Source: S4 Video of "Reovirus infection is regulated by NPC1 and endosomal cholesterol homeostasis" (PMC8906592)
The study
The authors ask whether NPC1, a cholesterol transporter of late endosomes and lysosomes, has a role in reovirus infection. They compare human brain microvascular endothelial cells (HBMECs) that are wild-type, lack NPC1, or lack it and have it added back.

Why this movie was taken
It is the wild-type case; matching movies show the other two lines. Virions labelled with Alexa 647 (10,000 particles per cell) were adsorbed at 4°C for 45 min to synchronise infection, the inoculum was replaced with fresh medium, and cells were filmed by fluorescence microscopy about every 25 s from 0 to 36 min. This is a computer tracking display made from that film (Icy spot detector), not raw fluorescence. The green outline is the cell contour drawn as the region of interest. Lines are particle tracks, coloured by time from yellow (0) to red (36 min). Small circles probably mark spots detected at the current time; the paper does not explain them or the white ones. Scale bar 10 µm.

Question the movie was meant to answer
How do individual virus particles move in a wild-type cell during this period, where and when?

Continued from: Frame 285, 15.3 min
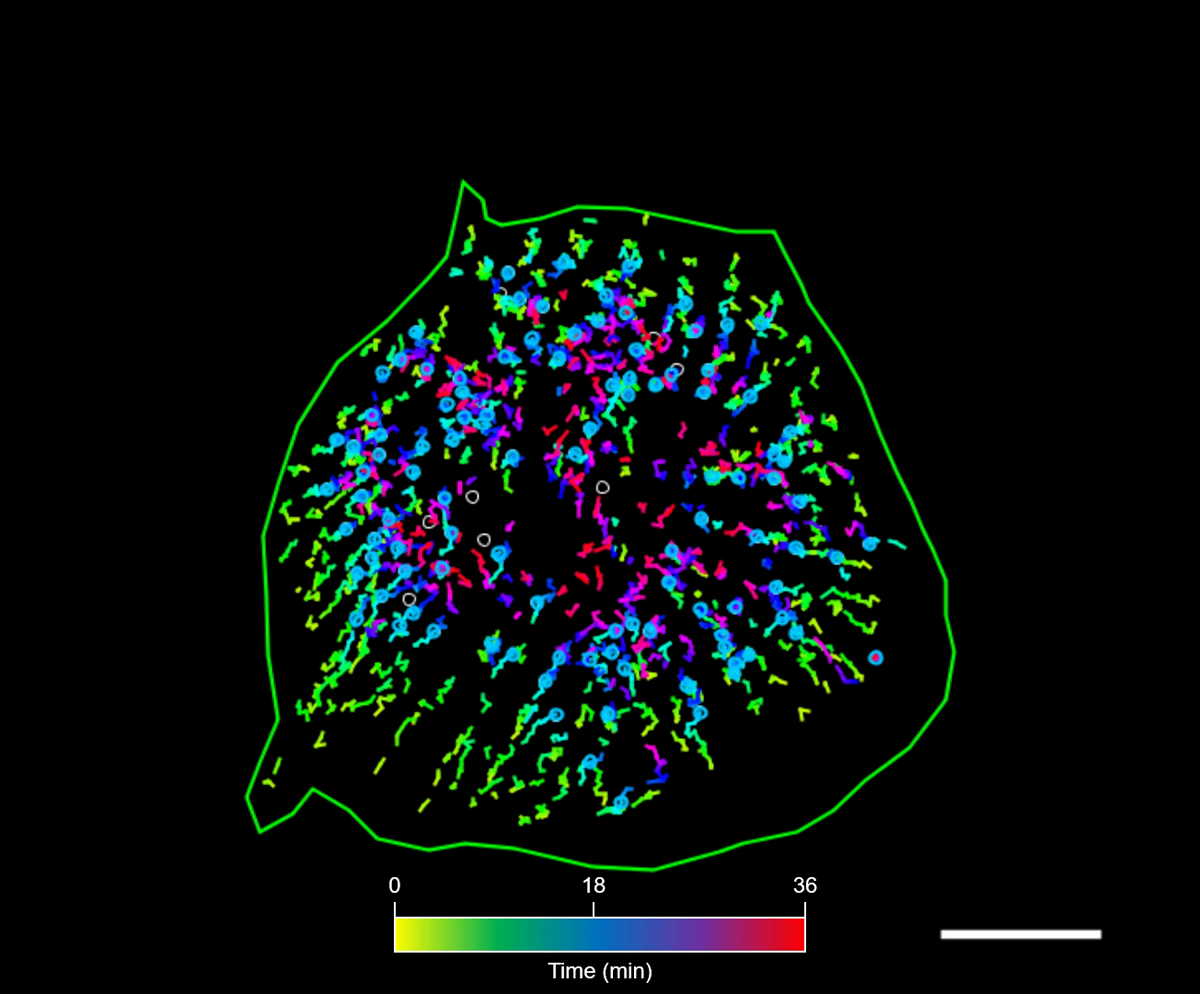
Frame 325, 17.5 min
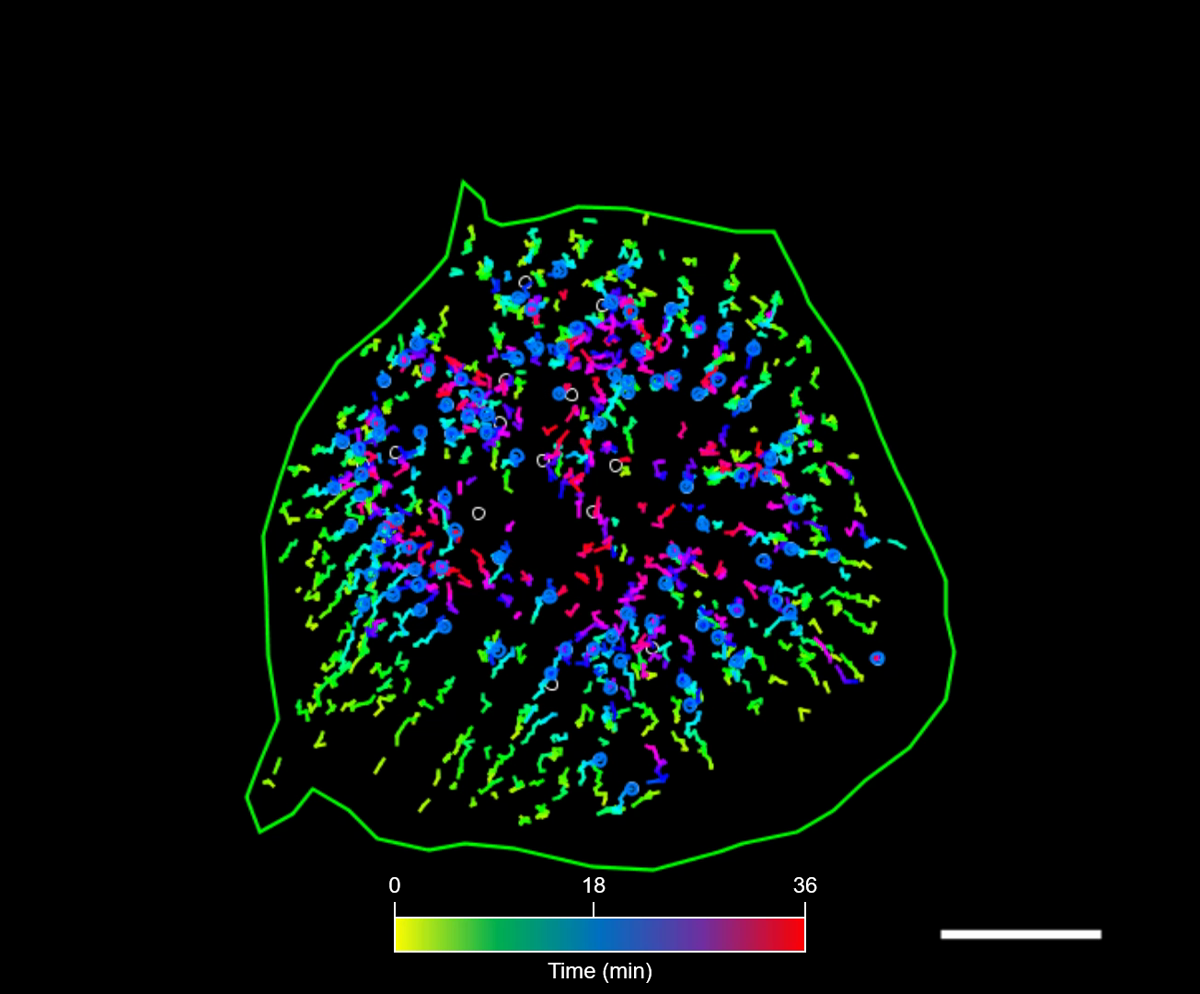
The cell is still drawing virus inward slowly, and the drift now reaches the upper-left margin, where virus earlier mostly jittered. Several particles there shift about 0.4 to 0.9 µm inward in 1.9 min, roughly 4 to 8 nm/s, while virus at the very top still has no common direction. Behind the lower margin, typical advances are 0.6 to 0.9 µm, the far-right virus stays fixed, and several viruses left of centre hardly move. A pull from several sides suits a cell-wide process. The granular cytoplasm has resumed receding along the lower and upper-left margins in brightfield of the same cell (S1 Video), and the virus keeps its place near its rim, so contraction of the cell body explains most of this shift.

One virus behind the lower margin loses its track, but successive unlinked spots continue about 2 µm inward, near 18 nm/s. This ended track is therefore probably neither uncoating nor a fast run.

Near the centre, an unlinked spot appears about 1.2 µm to one side, then about 0.7 µm back. If it is one virus, it could be in an endosome reversing direction, but separate particles could look the same.

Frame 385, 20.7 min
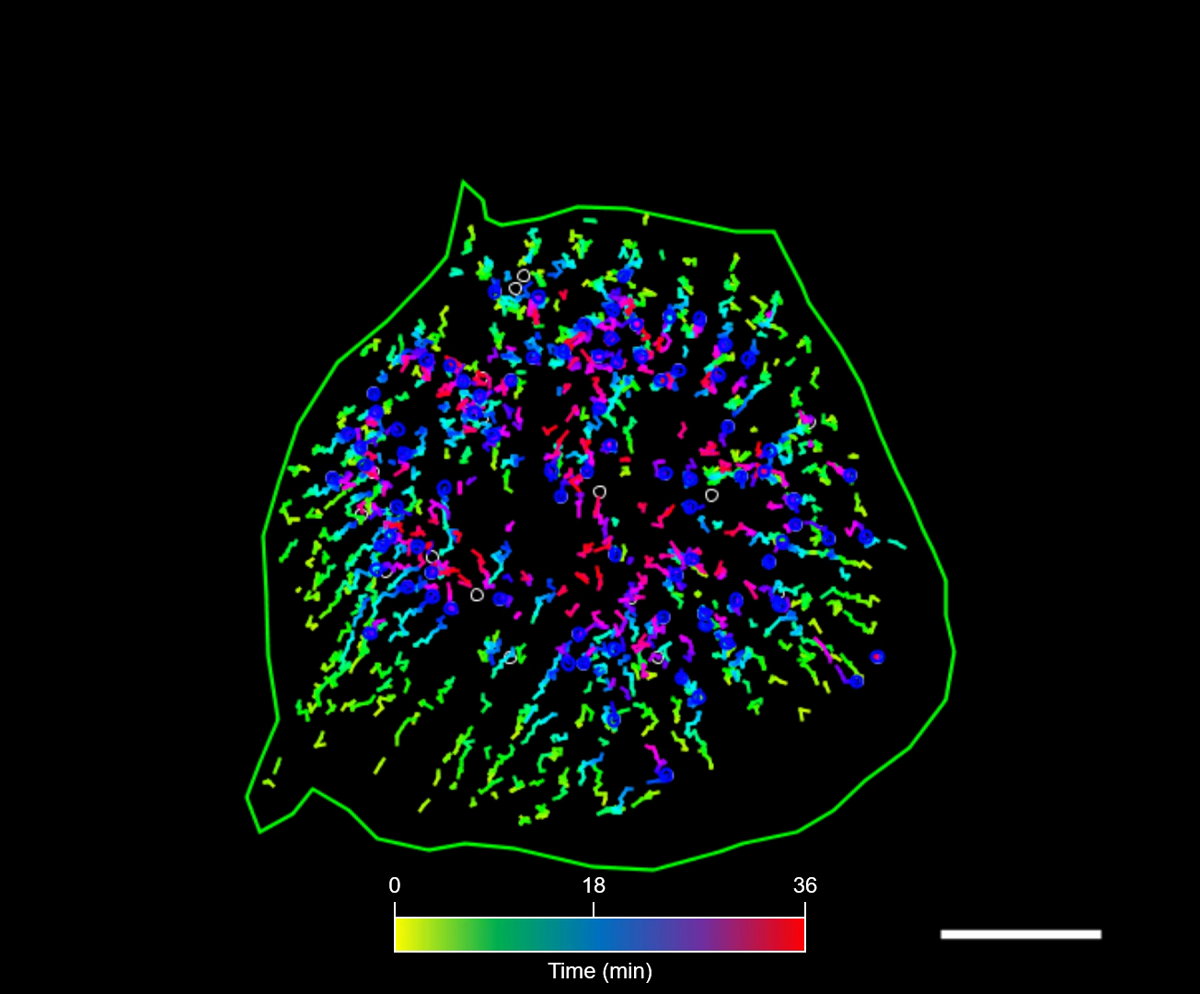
The cell continues to gather virus slowly, and most of it still lies in the rim of the contracted cell body. About 4 min pass here on the clock of the same cell's raw film (S1 Video), including a two-minute pause. Over that time the virus keeps almost the same position relative to the shrunken body. The centre gains at most a few tracked particles. One lies less than 1 µm from an earlier unlinked spot, so it was probably already there; the others have no continuous path from the edge and could be endosomes or virions on the upper surface.

Behind the lower margin, one virus loses its track, but unlinked spots lead about 2.6 µm inward to a newly tracked particle, near 11 nm/s overall. A neighbour, also with a track break, moves about 2 µm mostly along the margin. That sideways path argues against a purely radial pull, and could reflect lateral surface diffusion or an endosome on a microtubule running beside the edge.

The far-right virus stays fixed, while newly tracked particles near the right margin show that clearing remains incomplete. Some reovirions may be inside endosomes by now, but nothing here marks internalisation.

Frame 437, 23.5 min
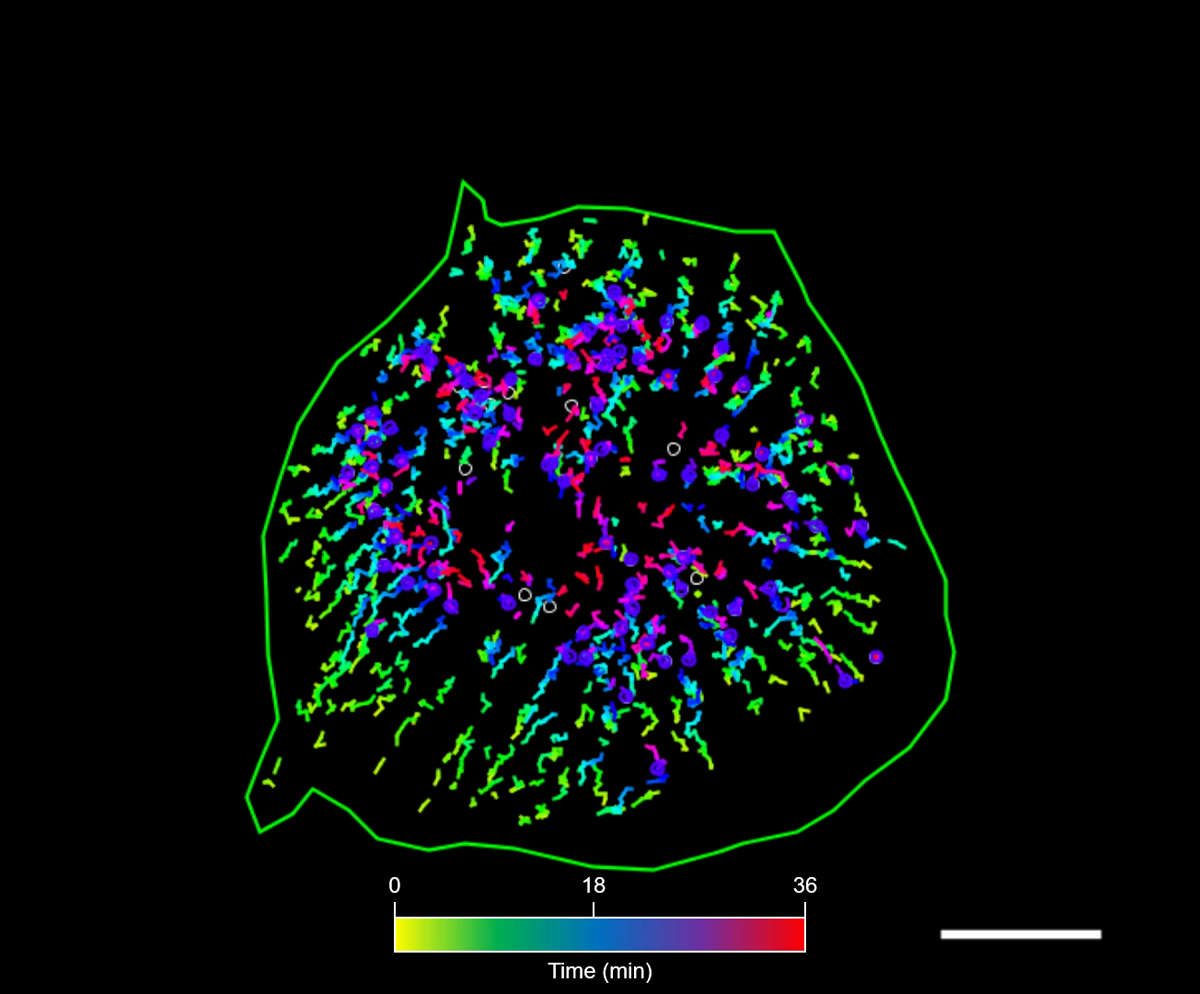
Virus now sits in a belt around the centre, and that belt is the rim of the contracted cell body. Over 2.2 min many tracked particles in it shift less than about 0.5 µm, while outer ones at the left and right margins advance roughly 0.4 to 1 µm, mostly under 8 nm/s. The fastest lower-margin virus gains about 1.5 to 1.7 µm, near 12 nm/s. The broad zone behind the pointed lower corner, where drift was strongest, is almost empty of tracked virus. Brightfield of the same cell (S1 Video) shows why: the granular cytoplasm has left that zone and now covers only about half its starting area, and most virus remains within about 3 µm of its edge.

Virus in the belt need not have reached endosomes near the nucleus. Surface virions gathered by the shrinking margin, or particles in early endosomes just beneath it, would look the same.

The centre does not visibly fill further. Unlinked spots there change places by 2 to 3 µm between successive positions, which could be endosome runs, but swapped identities are equally likely. The far-right virus stays fixed, well outside the cell body.

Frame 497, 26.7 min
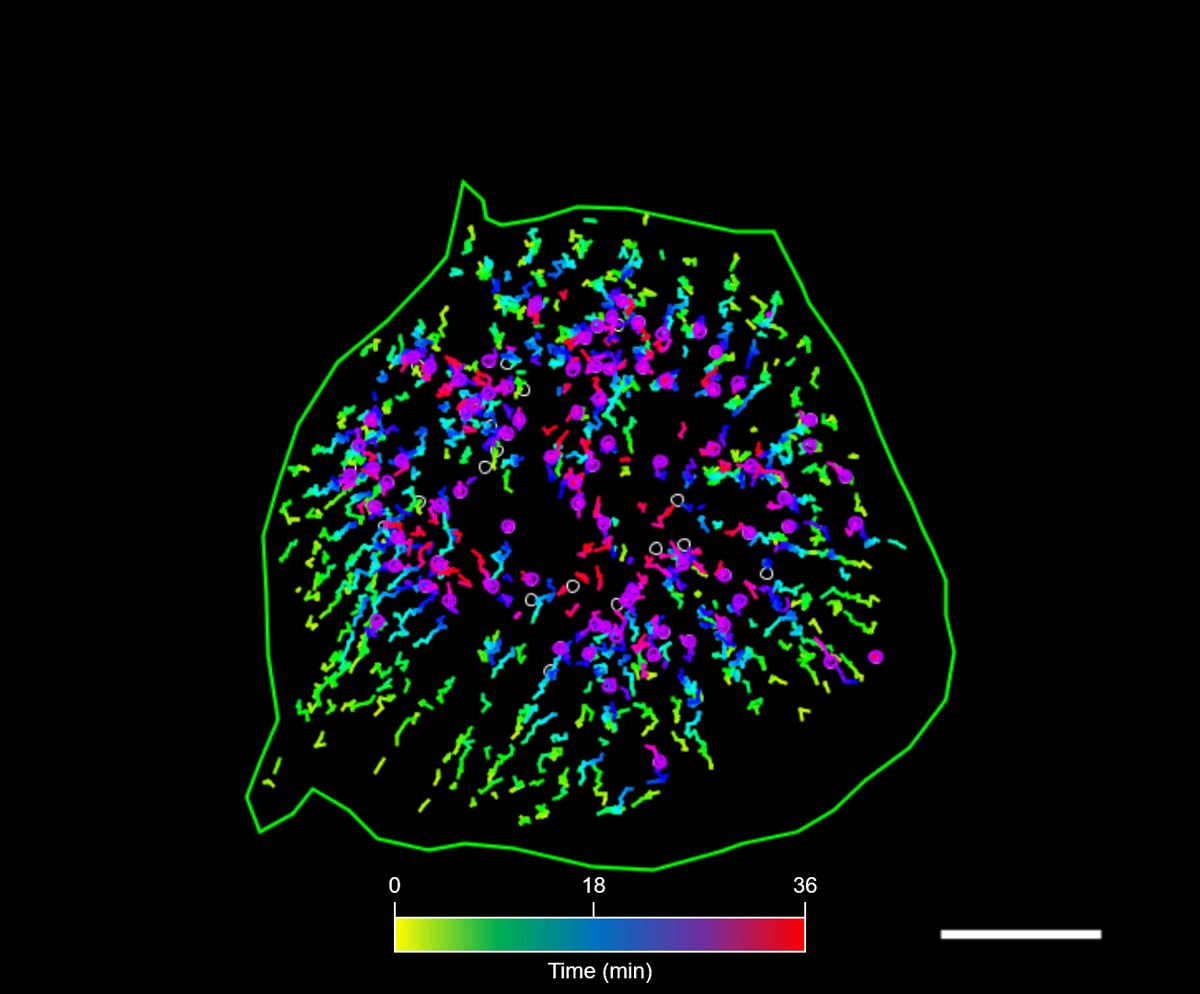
Virus is mostly lingering in the belt along the rim of the cell body, with only a slow residual pull inward. Over 2.6 min most belt particles at the left and upper sides shift about 0.6 µm or less. One near the lower right margin still moves about 1.5 µm, near 10 nm/s, while its fixed neighbour stays put. The outermost lower-margin virus, recently the fastest, gains only about 0.4 µm, so slowing is not confined to the cell interior. The granular cytoplasm is also contracting more slowly now in brightfield of the same cell (S1 Video), as expected if its retraction had been carrying the virus.

The centre gains a few tracked particles. One appears in its emptiest part, within about half a micrometre of an unlinked spot seen 2 min earlier, so it may already have been there. More unlinked spots now lie around the centre, and one stays within about 1 µm for a minute. Such local wandering fits virus in perinuclear endosomes, but surface virions above the nucleus remain possible, and many central detections at this stage coincide with little visible fluorescence. Nothing here reports cathepsin uncoating or core release.

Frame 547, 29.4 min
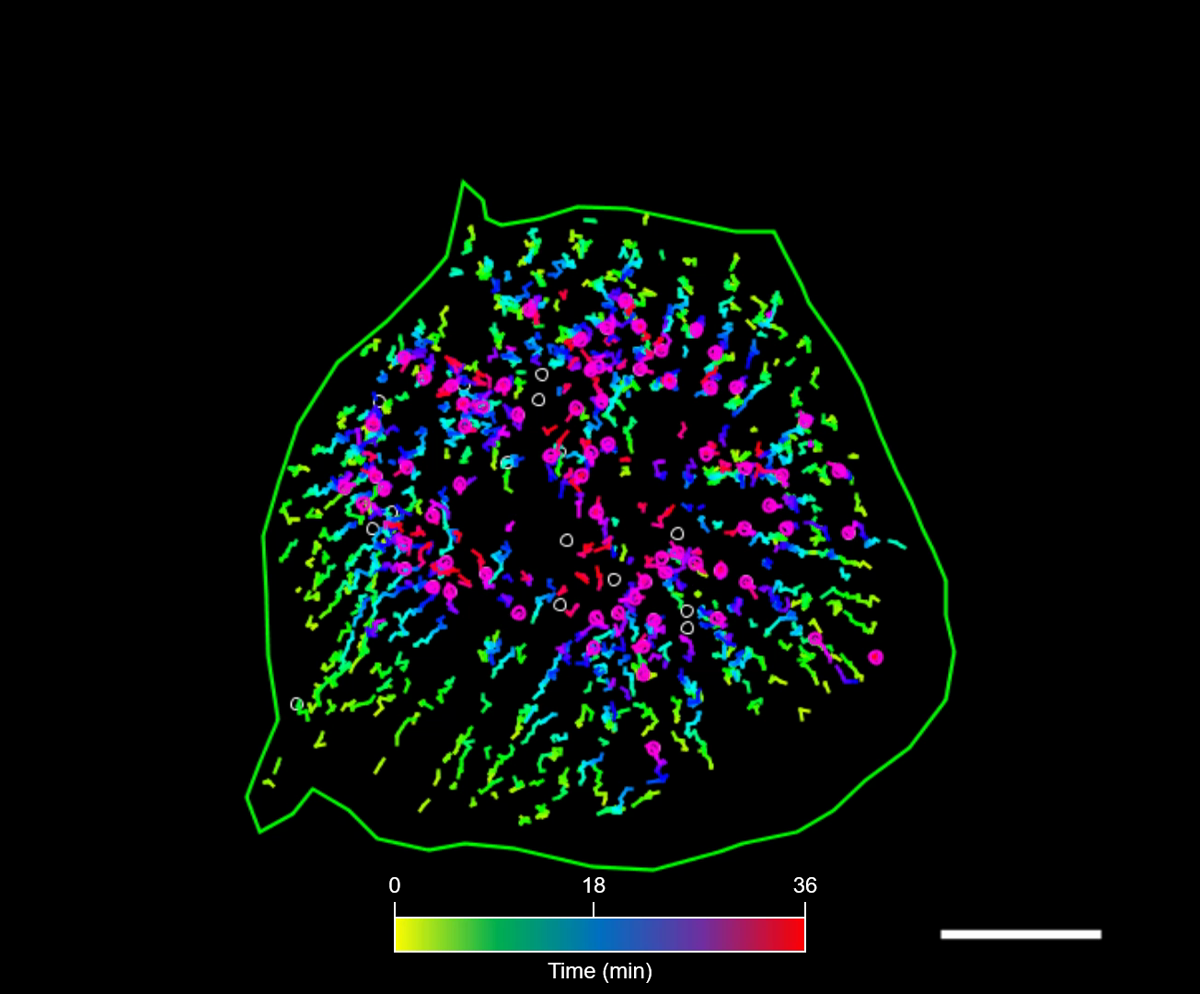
The cell still holds most virus along the rim of its contracted body, with inward drift left to a few outer particles. Over 2.1 min many viruses at the upper margin and in the left of the belt shift less than about 0.7 µm. In contrast, one near the lower right margin travels about 1.7 µm (roughly 13 nm/s), and the outermost lower-margin virus gains about 1 µm. The inward pull has therefore not switched off. The far-right virus stays fixed.

In this display the centre is not steadily filling. The virus in its emptiest part stays nearly still, then loses its track. Another track ends, and an unlinked spot about 1.2 µm away pauses for half a minute, then vanishes. Such losses could mean focus change, dim signal or missed linking, and do not show core release. Yet the raw film of the same cell (S1 Video) shows total fluorescence over the inner cell rising by about a quarter, partly as unresolved haze, so virus may be collecting there in a form the spot detector resolves poorly.

An unlinked spot also appears in the cleared zone near the pointed corner and slides about 1.4 µm in 0.8 min along the edge. No fluorescence is visible there in the raw film, so it may be a very dim straggler or a false detection.

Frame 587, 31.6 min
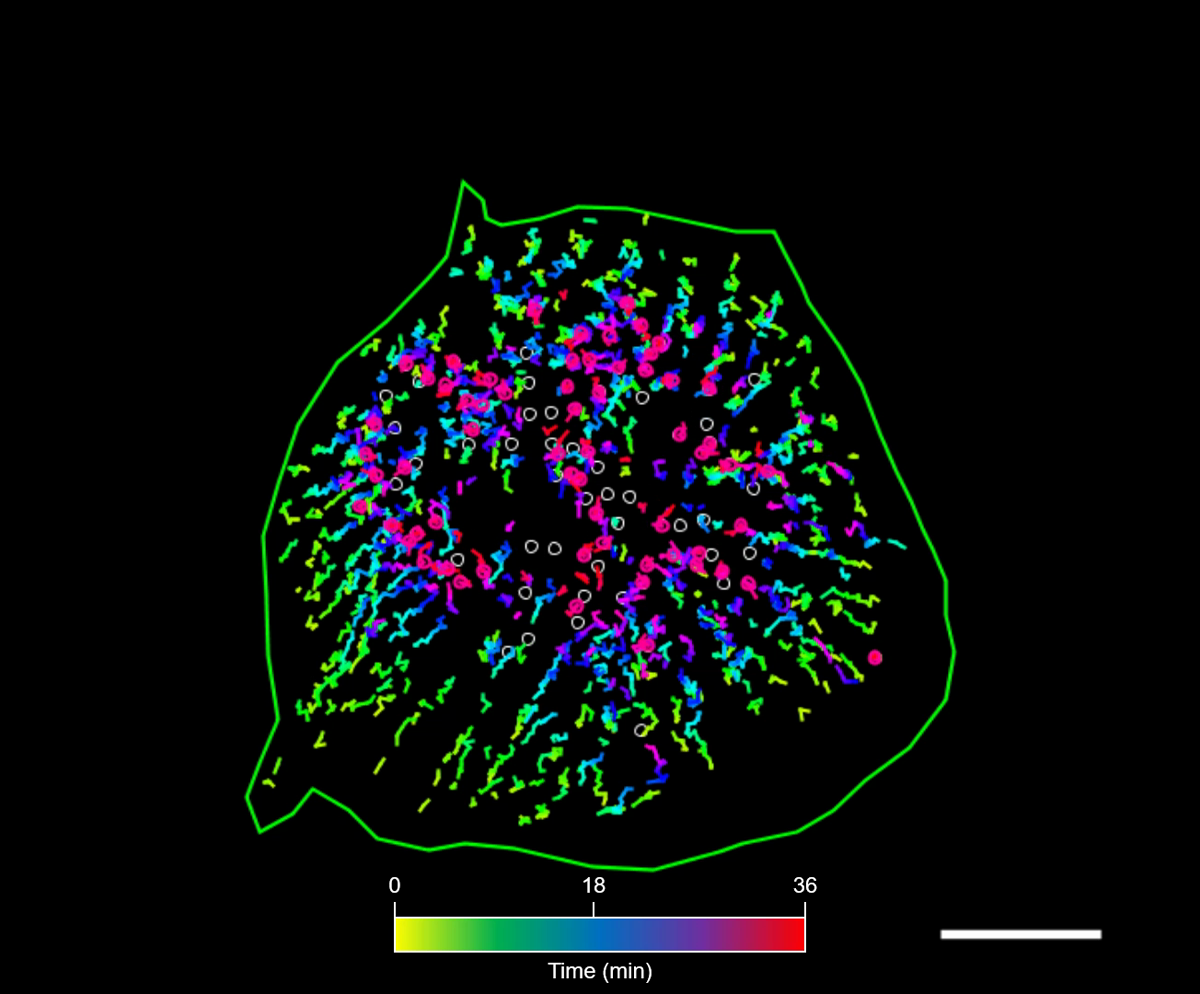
The cell still holds much of its virus around its contracted body, but some now lies deeper inside it. About 4 min pass here on the clock of the same cell's raw film (S1 Video), and many viruses still tracked at the upper and left sides shift less than about 0.5 µm. Over this time the raw film shows the virus's typical distance from the centre falling faster than the body shrinks, and fluorescence over the inner cell rising by about a fifth. Virus is therefore beginning to move inward within the cell, not only with it; endosomes gathering near the nucleus would do this, though a cell rounding up and stacking virus in projection could contribute.

The outermost lower-margin virus loses its track, but unlinked spots carry on inward, about 1.4 µm overall (roughly 6 nm/s); it lies nearly 4 µm outside the granular cytoplasm, so it is probably on a thin sheet or fibre left by the retracting margin. The far-right virus remains fixed.

Between 30.5 and 31.0 min, unlinked spots roughly double across the belt and centre while tracks end. That step hides a two-minute pause in filming, and images then come only once a minute, so this is probably failed linking, not a wave of uptake, uncoating or core release.

Two spots then revealed in the emptiest central region stay within about 0.7 µm. They could be virus in paused perinuclear endosomes or on the upper surface, and show no route inward.

